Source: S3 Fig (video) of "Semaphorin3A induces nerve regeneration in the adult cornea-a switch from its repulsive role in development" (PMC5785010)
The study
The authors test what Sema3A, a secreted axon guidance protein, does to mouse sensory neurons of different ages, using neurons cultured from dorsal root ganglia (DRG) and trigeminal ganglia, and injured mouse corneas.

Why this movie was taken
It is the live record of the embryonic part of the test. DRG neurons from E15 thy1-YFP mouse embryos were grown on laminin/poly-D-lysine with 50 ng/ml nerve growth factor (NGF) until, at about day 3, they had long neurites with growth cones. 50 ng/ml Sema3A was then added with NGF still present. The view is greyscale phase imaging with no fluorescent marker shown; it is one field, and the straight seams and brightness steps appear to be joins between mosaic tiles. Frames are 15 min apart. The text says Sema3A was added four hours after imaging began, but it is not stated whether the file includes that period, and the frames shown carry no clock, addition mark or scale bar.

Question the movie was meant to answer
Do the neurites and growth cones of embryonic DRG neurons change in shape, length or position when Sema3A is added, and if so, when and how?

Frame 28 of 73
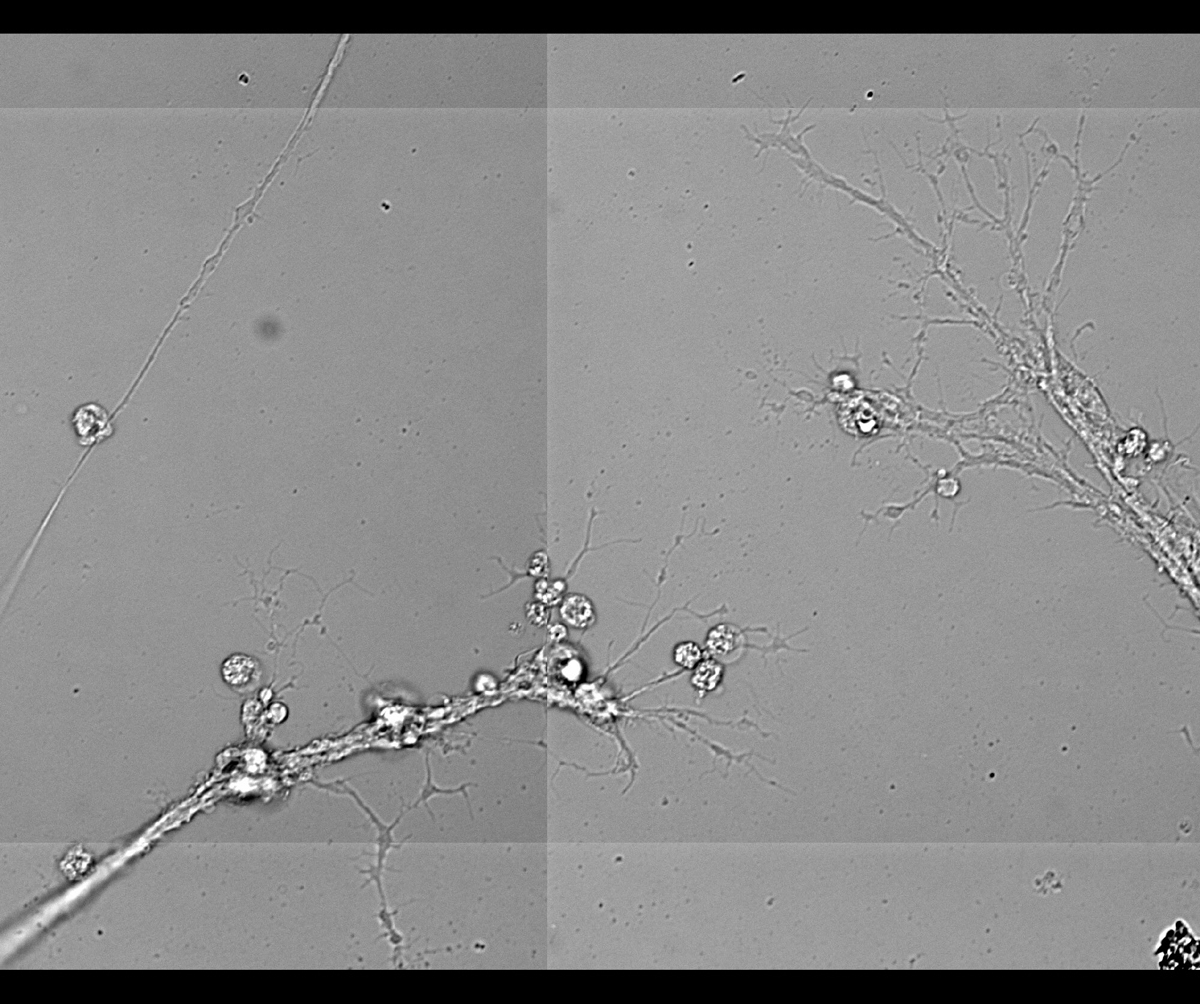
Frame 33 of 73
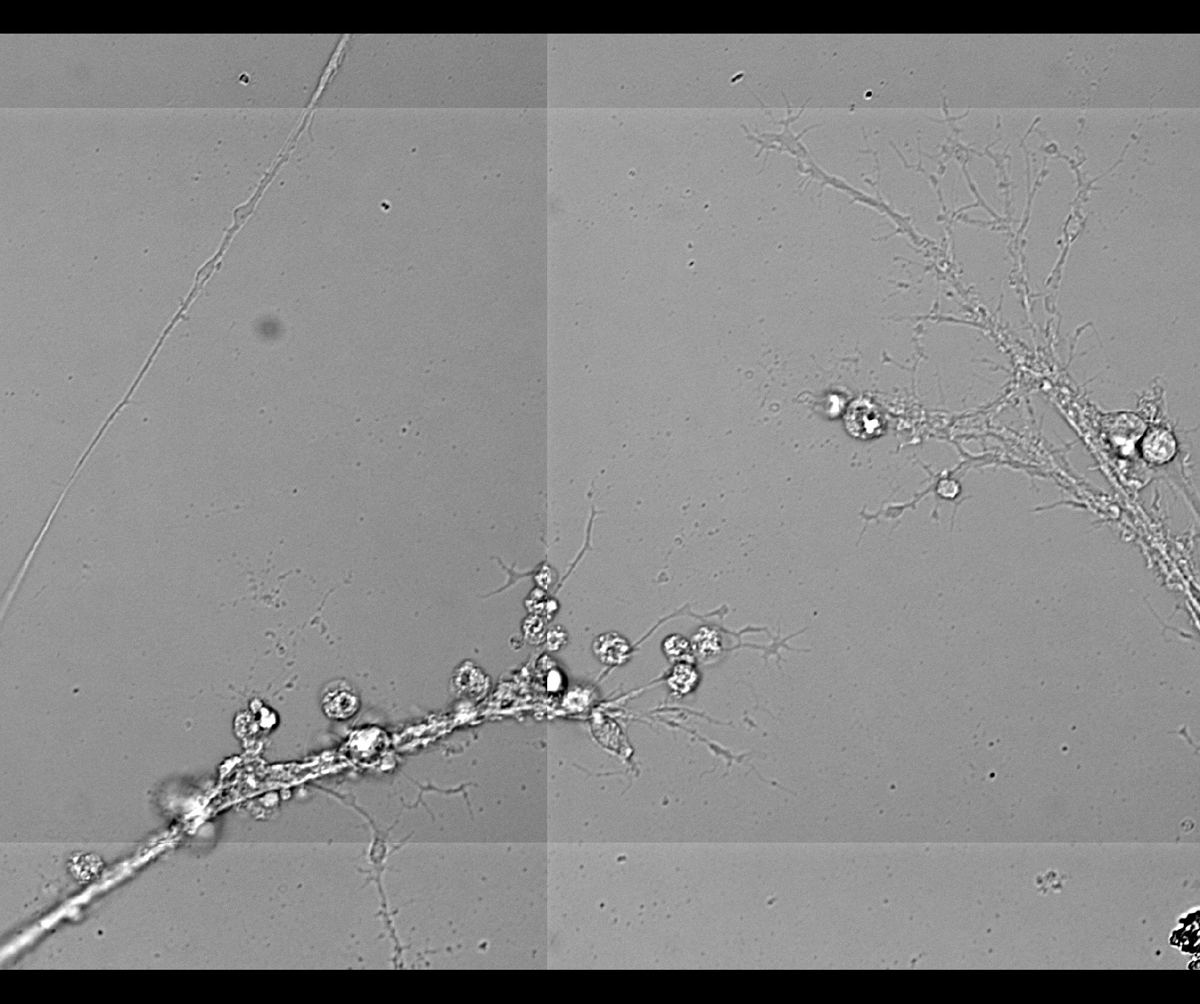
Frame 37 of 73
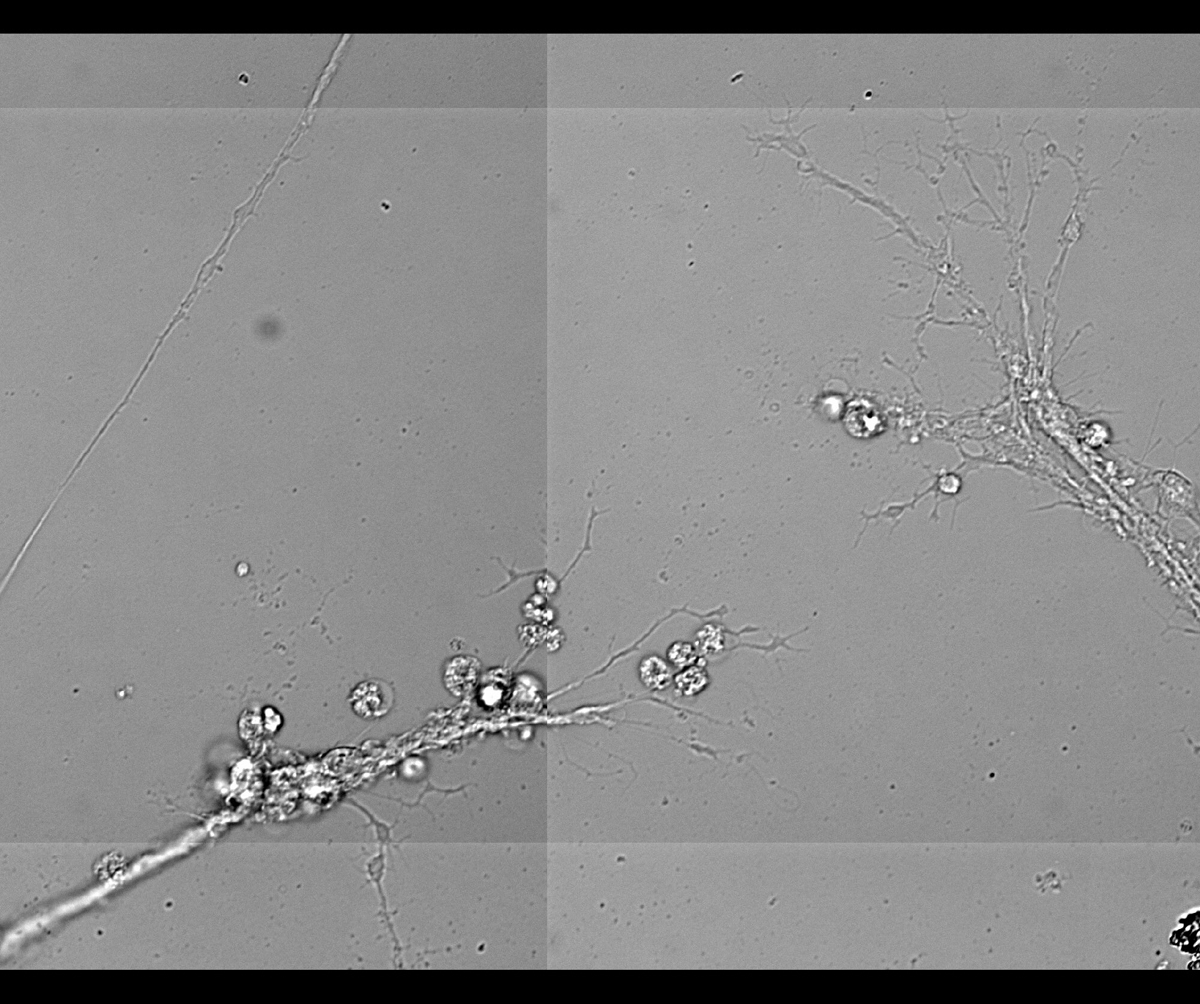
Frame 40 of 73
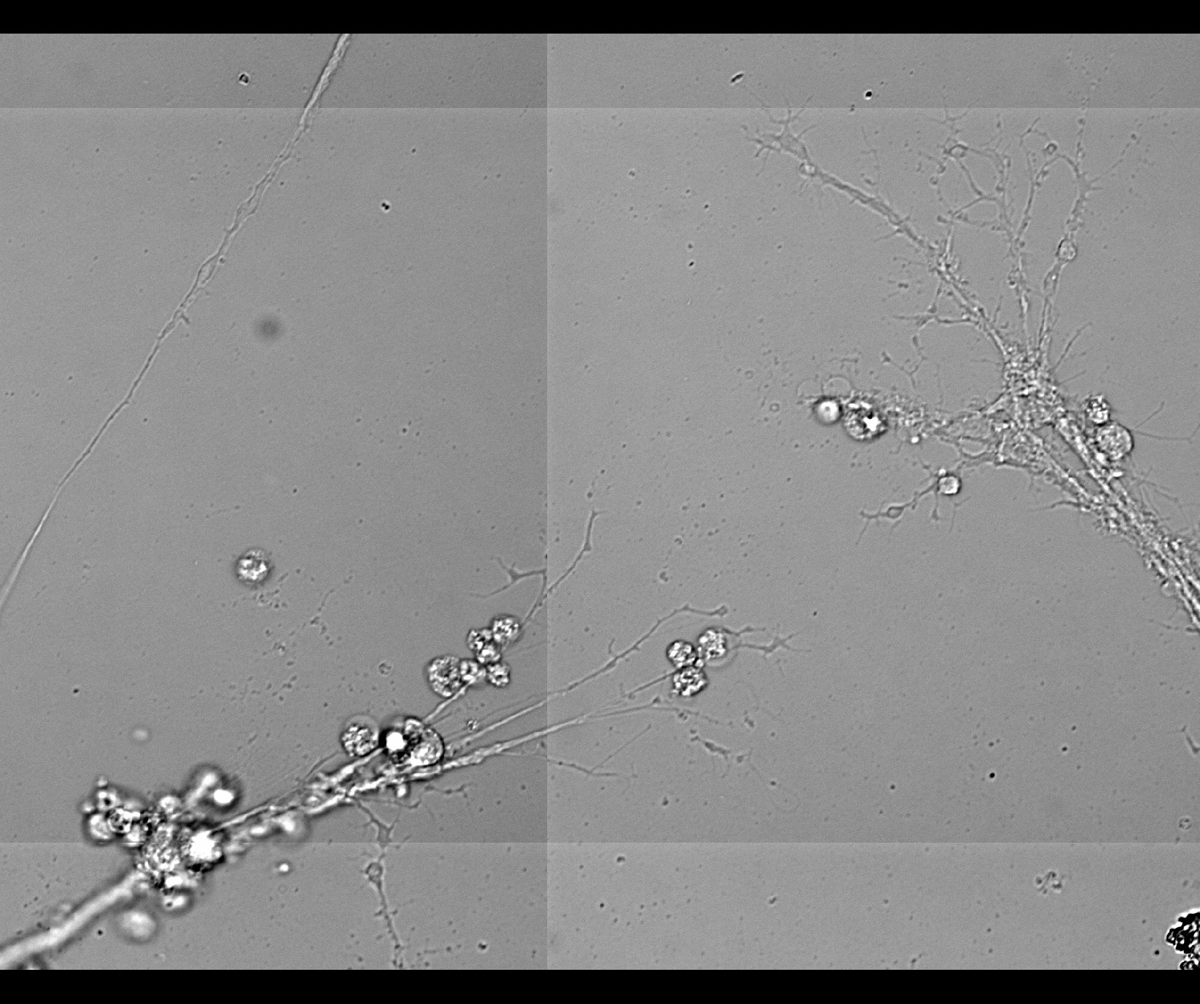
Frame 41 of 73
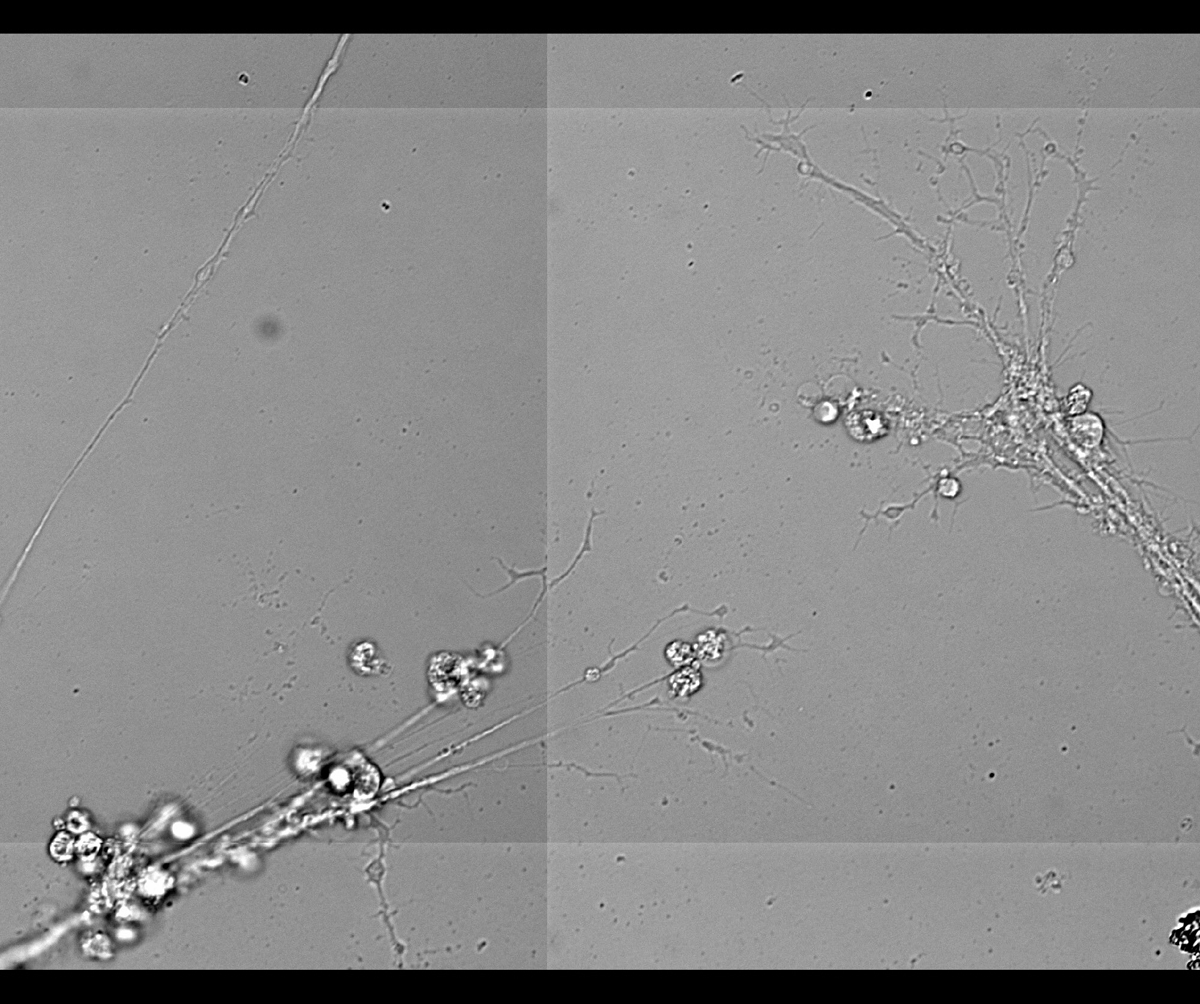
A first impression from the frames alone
The shaft withdraws for hours while its growth cones stay spread. Hub and shaft slide far baseward while the forward tips keep their spiky ends and the branches behind them lengthen. Sema3A is classically expected to collapse the growth cone first, with axon retraction following. Here the distal part is passively stretched between an anchored tip and a shortening shaft. The shortening may arise in proximal axons or cells out of view. Whether this is a Sema3A effect cannot be decided without the addition time and a control.

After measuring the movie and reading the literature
Nerve bundle pulls back while three tips hold
In a dish of embryonic sensory neurons given Sema3A, one thick nerve bundle slid back towards its cell cluster for about six hours while three of its seven forward tips stayed where they were on thinning strands, and these then broke up within about an hour.

Sema3A is expected to collapse growth cones and then shorten the axon. The first reader saw one bundle withdraw while its cones stayed spread. That is only partly so. Of seven forward tips present at frame 27, three keep place and form to frame 50, and four are lost or cut off by frame 40.

The slide itself is firm. A marker cell near the front of the shaft is still until about frame 25 and then travels about 530 pixels baseward by frame 51, fastest in frames 35-47. In the same frames the star-shaped cone moves at most 1.0 pixel and its neighbour 1.4, as little as specks on the dish. Their strands thin and lengthen from about 200 to 725 pixels. Drift is about 2 pixels.

Whether the held cones are alive is unresolved. Their filopodia alter, but the star never advanced, it is nearly as still as debris in frames 36-44, and a fragment of a lost tip is just as immobile. In frames 51-54 all three held tips and their strands bead or fade together.

The S2 mosaic shows that the source cluster moved slightly towards the tips, not away, with hub cells ending against it. Shortening therefore lay in the bundle near its base, as the reader suspected. That it was active contraction, and that the tethers were stretched passively, is inference. Clusters also drew together. Elsewhere in that mosaic another bundle loses its fine tips while cells pile on its shaft, which does not support a general rule. The right-hand fan looks like ordinary retraction with trailing remnants.

Bundled axons contract and stretch anchored partners without any repellent (PMC10999686). Axon contraction that exceeds growth-cone pull is a standard account of retraction (PMC6275320). Collapse and retraction under Sema3A are already attributed to different myosins (PMC7563147), and the same laboratory later found that only about half of cones collapse (PMC8217491). By contrast, PMC2217550 saw cones retract first.

The paper reports and arrows this retraction; its Fig 2B shows the surviving cone without comment in the passages read. Fig 2A and 2B match frames 1 and 51, 12.5 h apart rather than 10 h, so the addition time is uncertain. No vehicle movie exists, so Sema3A's role is untested. This is one example of a known mechanical behaviour.

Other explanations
These are not all exclusive of the mechanical account.
1) Sema3A weakened the cones first and the shaft followed; the held tips are inactive remnants. About 25% as the full account. For: 4 of 7 lost, no cone advances, stillness near that of debris, joint breakdown in 51-54. Against: visible filopodial change and taut tethers for 6 h.
2) Trigger other than Sema3A: spontaneous contraction and clumping, or ailing culture. About 40% as trigger; not excluded. For: clusters draw together, rounded cells and debris gather, late beading. Against: paper says extra NGF caused no immediate change, but shows no such movie.
3) Source cluster towed the shaft: under 5%; it moved the other way.
4) Marker cell crawled along a still shaft: under 3%; the hub and the thick shaft itself leave their places.
5) Stage drift, focus or splice: under 2%.

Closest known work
Nearest opened: PMC10999686. Axon bundles between neuronal aggregates, DRG included, contract without repellent, draw aggregates together and stretch axons anchored on the far side. Same: bundle contraction with stretching of an anchored part. Differs: no Sema3A, no free growth cones.
PMC2217550 (opened): E14 DRG with NGF and Sema3A; growth cones retract first, then axons over 3 h. Same treatment; opposite order from the 3 held tips.
PMC7563147 (review opened): reports Brown et al. 2009, Sema3A collapse and retraction in DRG use different myosin II isoforms; the 2009 paper was not opened.
PMC6275320 (review opened): retraction when axon contraction exceeds growth-cone force.
PMC8217491 (opened): same lab; about half of cones collapse with Sema3A, so 3 of 7 surviving is not surprising.
PMC5785010 (source, opened).
PMC5478281: search opening only.
Left as new: only the example, a minority of cones holding for 6 h as a bundle shortens with Sema3A present.

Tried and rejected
First marker and hub tracks by template matching lost their targets late; the marker was redone by brightest-spot tracking and checked on overlays; no hub speed is claimed. The lag-correlation test of life is confounded by focus and passing cells before frame 28 and gives only a marginal difference later. Immobility as a sign of life was rejected because a dead-looking fragment is equally immobile. Tip-box contrast was tried as a loss measure; it follows loss of some tips (lower-left 7.7 to 2.8, frames 27 to 36; star 6.8 to 4.5, frames 51 to 52) but blurs others through specks, so the 3-of-7 count is by eye. A shift of about 1.5 px over frames 8-14 and a dark clump at frame 13 do not fix the addition time. Ten literature searches found no closer case.

